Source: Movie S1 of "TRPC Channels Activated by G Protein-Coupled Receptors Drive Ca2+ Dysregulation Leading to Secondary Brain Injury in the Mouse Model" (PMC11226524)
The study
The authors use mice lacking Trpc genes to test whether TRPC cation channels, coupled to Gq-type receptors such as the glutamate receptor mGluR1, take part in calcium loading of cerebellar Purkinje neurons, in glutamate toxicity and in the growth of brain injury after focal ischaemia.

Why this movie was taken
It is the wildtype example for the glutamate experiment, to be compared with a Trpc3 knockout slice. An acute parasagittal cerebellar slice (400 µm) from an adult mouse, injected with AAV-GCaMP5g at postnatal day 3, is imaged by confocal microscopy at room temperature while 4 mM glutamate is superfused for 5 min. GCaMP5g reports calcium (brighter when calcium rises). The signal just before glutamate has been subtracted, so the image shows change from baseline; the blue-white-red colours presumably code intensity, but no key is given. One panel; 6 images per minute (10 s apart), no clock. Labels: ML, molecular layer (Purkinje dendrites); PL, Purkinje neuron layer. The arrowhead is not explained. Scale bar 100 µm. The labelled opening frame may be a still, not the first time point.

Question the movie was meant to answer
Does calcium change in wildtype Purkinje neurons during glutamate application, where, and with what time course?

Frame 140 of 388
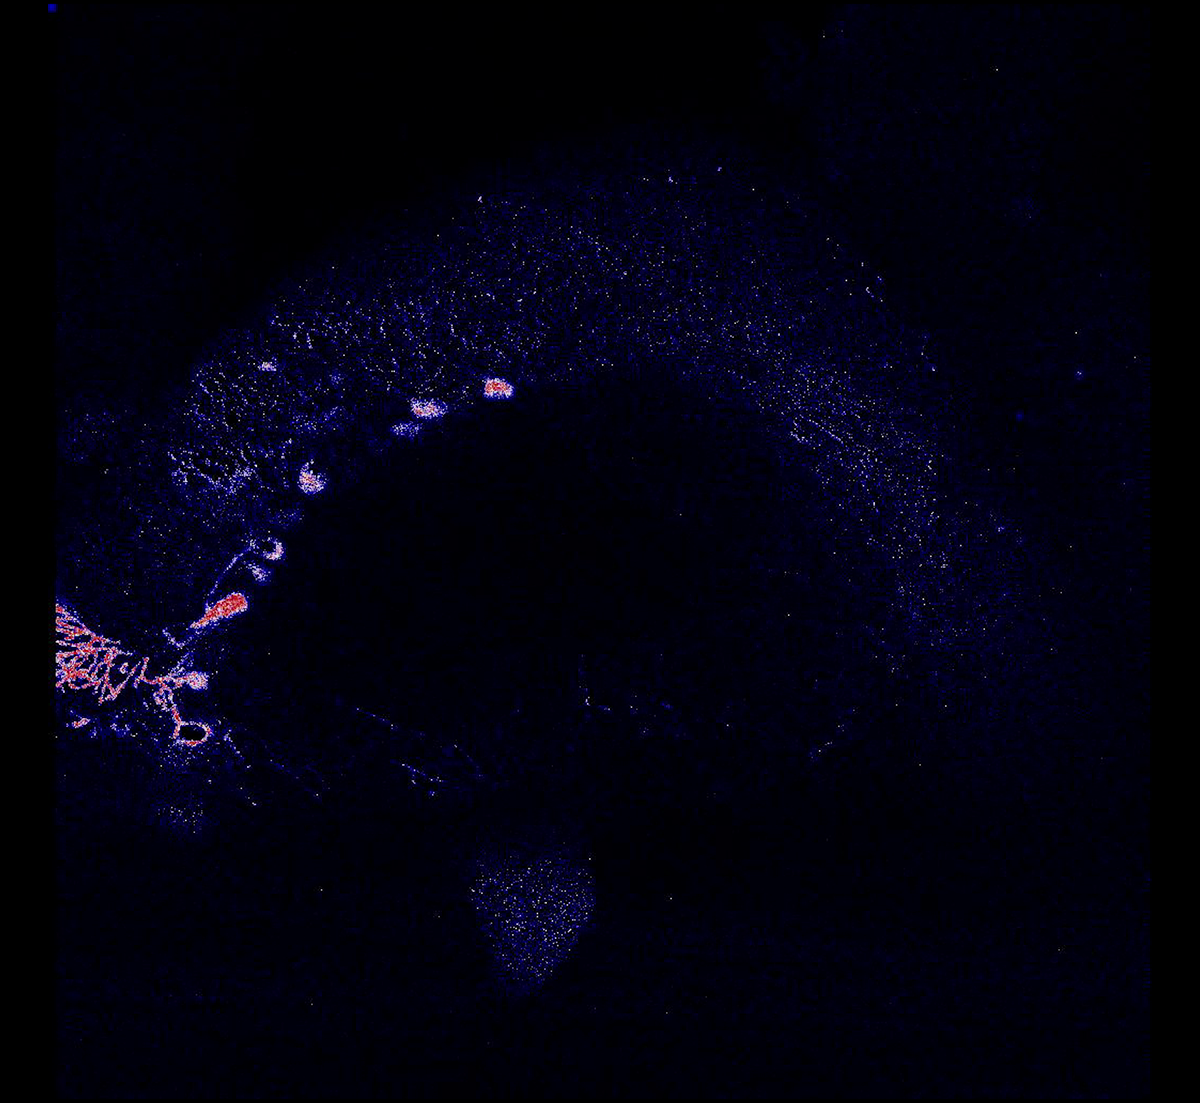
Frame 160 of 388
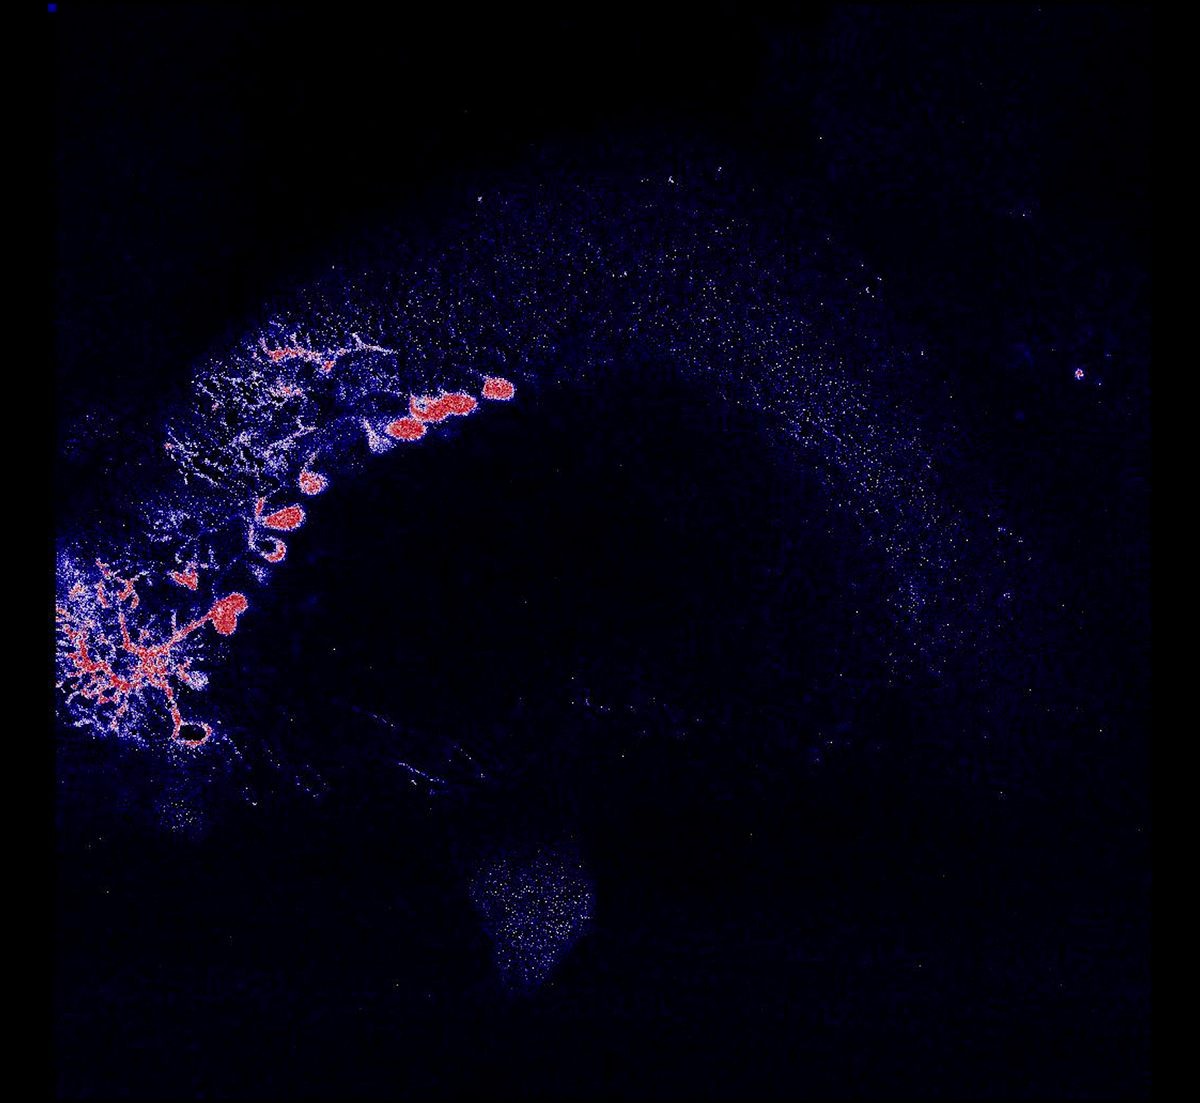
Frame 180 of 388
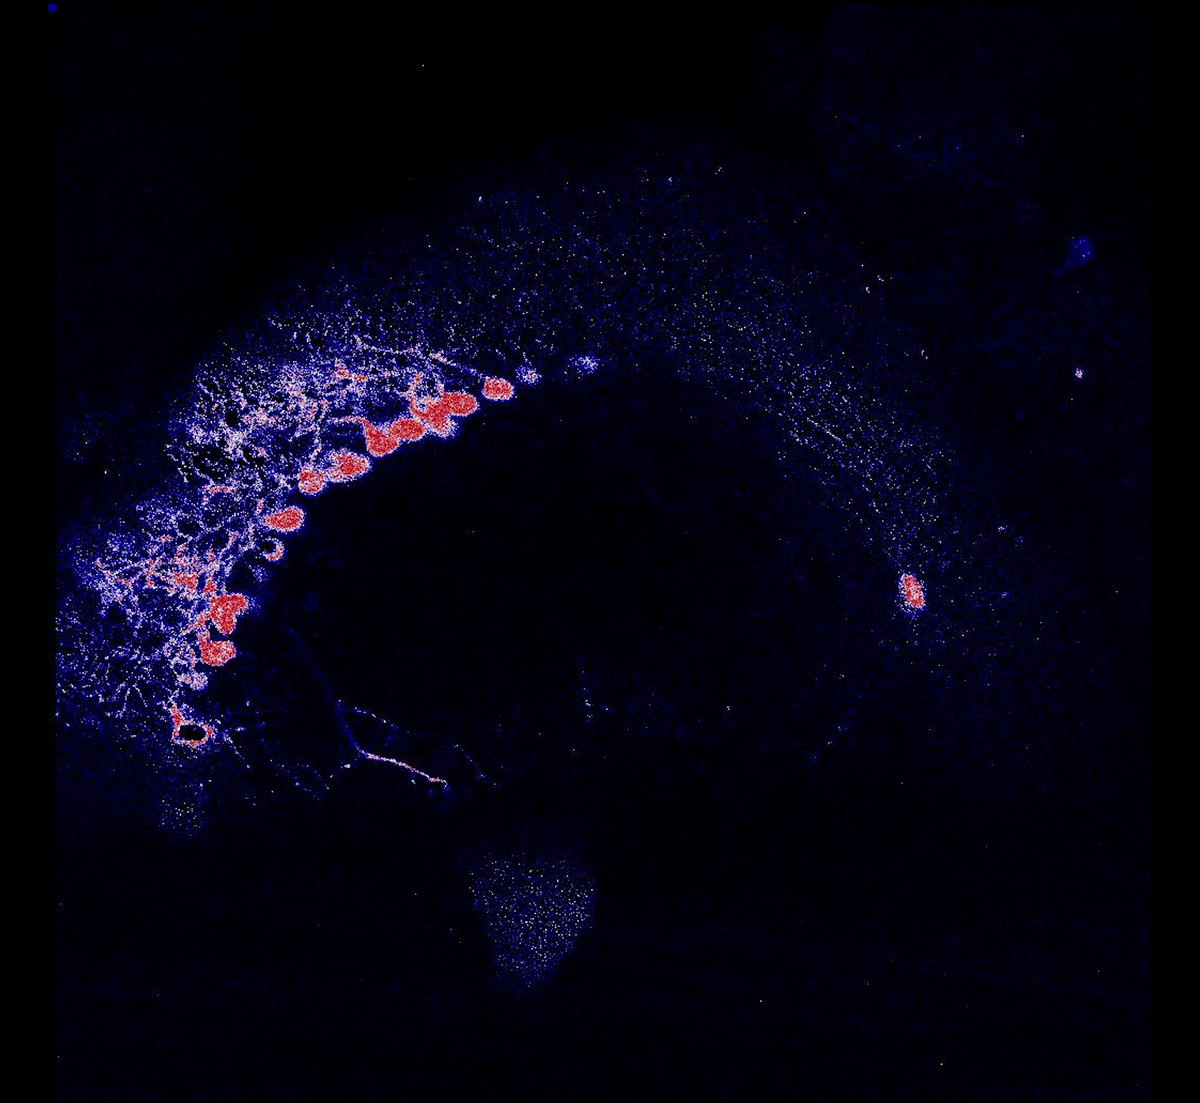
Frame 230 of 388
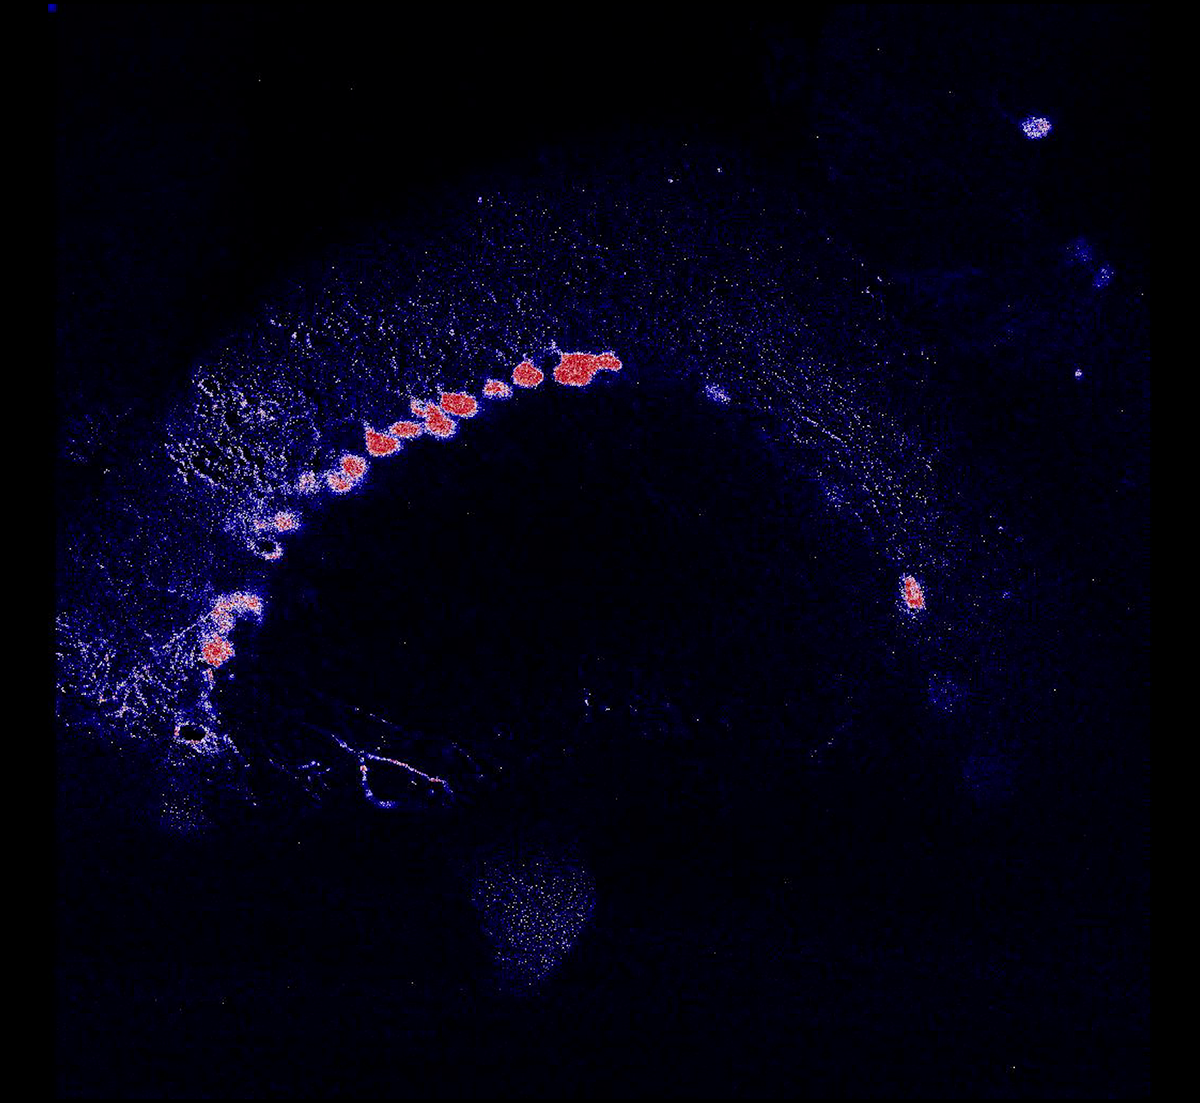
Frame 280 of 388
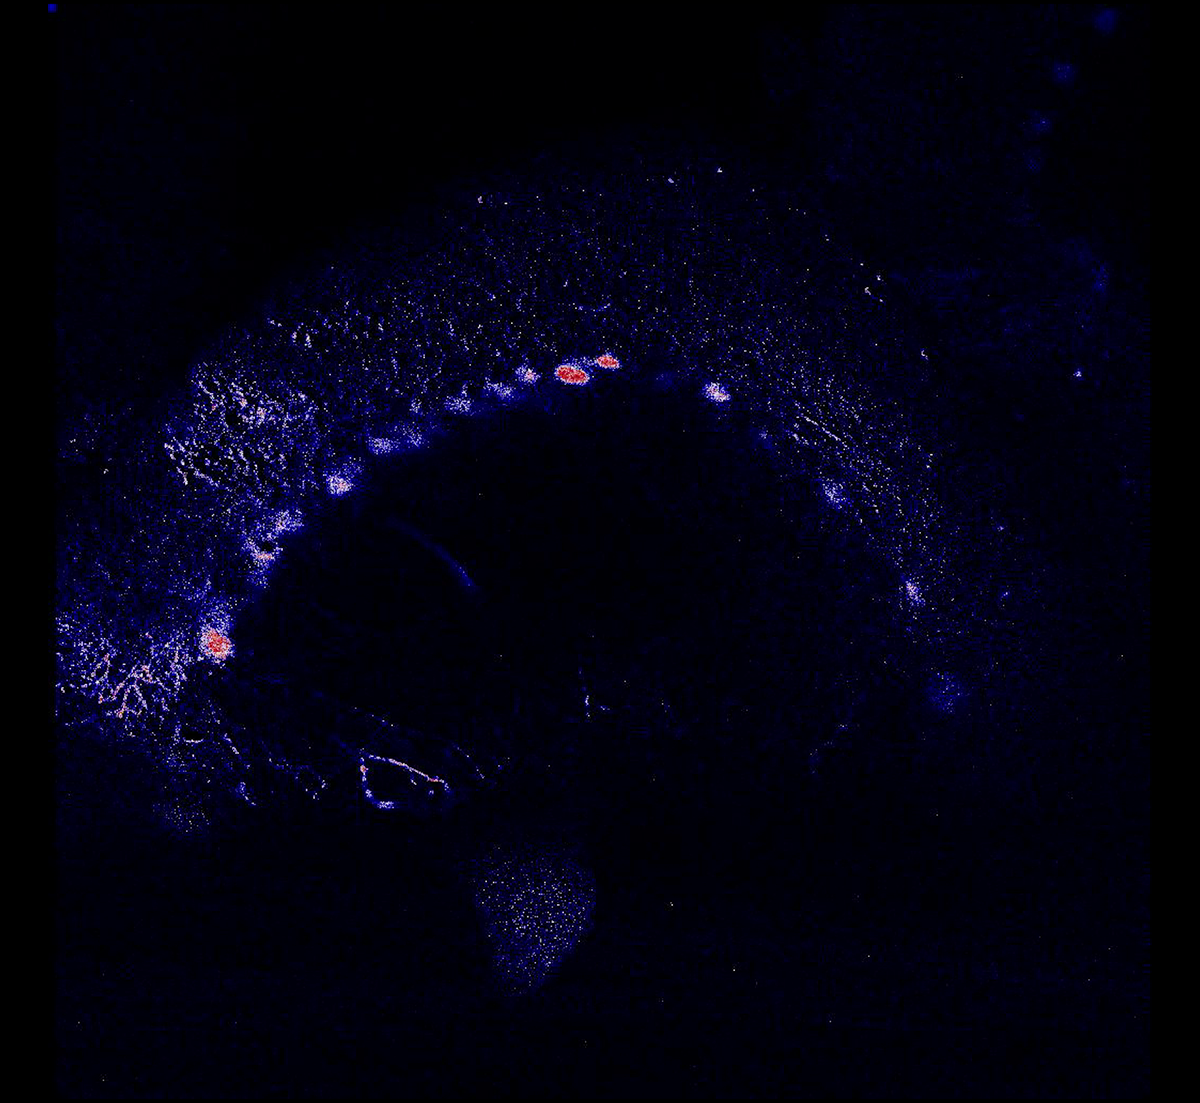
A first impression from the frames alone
Late-recruited Purkinje neurons load their somata with little or no dendritic tree, while early ones fill whole trees. Frames 120-180 show extensive dendritic GCaMP5g signal above the early half of the row. Somata joining from about frame 195, and the isolated far-side soma, become just as strong, but the molecular layer above them keeps only its baseline speckle. Dendritic participation thus seems to drop with distance or recruitment time within one wildtype slice. Inference: slowly rising glutamate or depolarisation could inactivate dendritic calcium channels before they regenerate, leaving somatic entry or store release. Dendrites severed or tilted out of the focal plane are a plain alternative. It matters because sparse dendritic filling could otherwise be read as a genotype effect in the knockout comparison.

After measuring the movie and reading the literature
Soma-only calcium follows position more than lateness
In one mouse brain slice given glutamate, seven of seven measured nerve cells at the crown and far side of the fold brightened in the cell body with almost no signal in the branch layer above, and this tracked where they sat more closely than how late they responded, for a reason the movie cannot settle.

Not tested first: nothing in this material shows whether crown and far-side Purkinje cells have dendrites in the imaged plane. There is no z-stack or calcium-insensitive label, and an indirect texture test was uninformative. The cause is therefore inferred.

What is seen. In one wildtype slice under glutamate, 7 of 7 measured crown and far-side somata brighten strongly while the molecular layer above stays at 0.033 or less. Six of six comparable left somata have 0.37-1.04 above them, and three cells between are graded. The crown signal is at most about 1.6% of the left one. Crown cells do show short proximal stubs.

Lateness is not supported as the reason. Dendritic signal follows position (-0.88) more than onset (-0.63), and onset adds nothing once position is held constant (-0.07), with any one cell left out (-0.16 to 0.11). The limits matter: onset and position are themselves correlated (0.69), no crown or far cell is early, and overlap is four cells starting together, two with and two without dendrites, plus one early cell with little. In knockout Movie S2 there is no relation: little dendritic signal in 4 of 12 early and 4 of 9 late cells. Movie S4 has only 7 responders, all late and soma-only, so it cannot decide.

The likeliest reading, about even odds, is ordinary: focal plane and patchy reporter expression change along the lobule. The published baseline supports it in part. Against it, crown speckle matches that over responding cells, the far left responds most yet has as little baseline fine structure as the crown, and the crown layer later holds stable texture. Real regional physiology and cut dendrites remain open. Known TRPC3 differences between Purkinje populations form bands and differ between lobules, which does not match this gradient.

A by-product. Movie S3 shows the same field under DHPG (alignment 0.84). There 8 of 13 left-to-crown somata reach 0.95-1.88, while the layer reaches at most 0.11, with a brief left-side dendritic signal; 0 of 4 far cells respond. This sits poorly with the text's 'again dominant' dendritic loading, but it is one of seven slices, the caption points to an initial glutamate treatment, and desensitisation or saturation could explain it.

Nearest print is the source's own Fig. 1b-c, which displays the pattern without comment. What remains new is the per-cell count. 'Artefact' is my best label for an imaging-sampling cause, not a proof. Whole-field averages mix in how many dendrites lie in plane, so genotype comparisons would gain from per-cell controls.

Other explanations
1. Lateness (channels inactivate as glutamate rises slowly): about 10%. For: raw rho -0.63; no crown or far cell is early; S4's 7 late cells are soma-only. Against: partial -0.07; t8 cells split 2 with, 2 without; S2 shows no relation. The confounding means it is unsupported, not excluded. 
2. Real regional physiology: about 18%. For: graded pattern; structure in the crown plane; far soma F4 responds to glutamate (1.93) but not DHPG (0.07), unless focus shifted. TRPC3 differs between Purkinje populations (PMC6733575). Against: those are bands and lobules, not a gradient along one parasagittal arc; DHPG drives 3 of 3 crown somata (0.95-1.88). 
3. Cut or damaged crown dendrites: about 14%; not separable from tilt here. 
4. Clipped bright dendrites: about 4%; bright left clumps rise less, crown baseline is only moderate grey. 
5. Drift or display: about 4%; the same display finds left dendrites and the tissue patch stays 10.2-10.7, but the crown falls by 0.04, so a small focus or bleaching change exists.

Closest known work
Nearest opened: PMC11226524 (source): same slice, pattern visible in Fig. 1b-c. Left as new: only the per-cell measurement and the finding that position outranks lateness. 
PMC6733575 (opened, passages): TRPC3 in soma and dendrites, higher in zebrin-negative cells. Same: Purkinje cells differ in this pathway. Differs: bands and lobules; no soma-versus-dendrite calcium under glutamate in the passages read. 
PMC4183427 (abstract only, a lead): mGluR1 plus depolarisation unlocks dendritic P/Q spikes; single cells, fast signals. 
PMC3105010 (abstract only, a lead): Purkinje dendrites remodelled toward one parasagittal plane; anatomy only.

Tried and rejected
Lateness: not supported, but confounded with position. 
Low sensitivity: rejected, bound about 1.6%. 
Low baseline expression alone: not sufficient. 
Texture test for in-plane dendrites: uninformative, partly against my reading. 
S2 weakness: wedges of 0.2-0.4 include haze and neighbours; B6's wedge peaks at t10, before its own soma at t17, so B6 is not evidence of late dendritic filling. 
S3 'sustained dendritic' signal: left-layer mean 0.008 to 0.058 while spatial SD goes 0.114 to 0.248 and negative pixels 14% to 20%; looks like relief from drift or swelling, and the patch brightens too. 
Transients shorter than 10 s cannot be excluded. 
Corrected from my first version: DHPG somata of 0.95 or more are 8 of 13, not nearly all, and DHPG did give a brief dendritic signal on the left (L6 0.083, M1 0.108; layer mean 0.040 at t8).

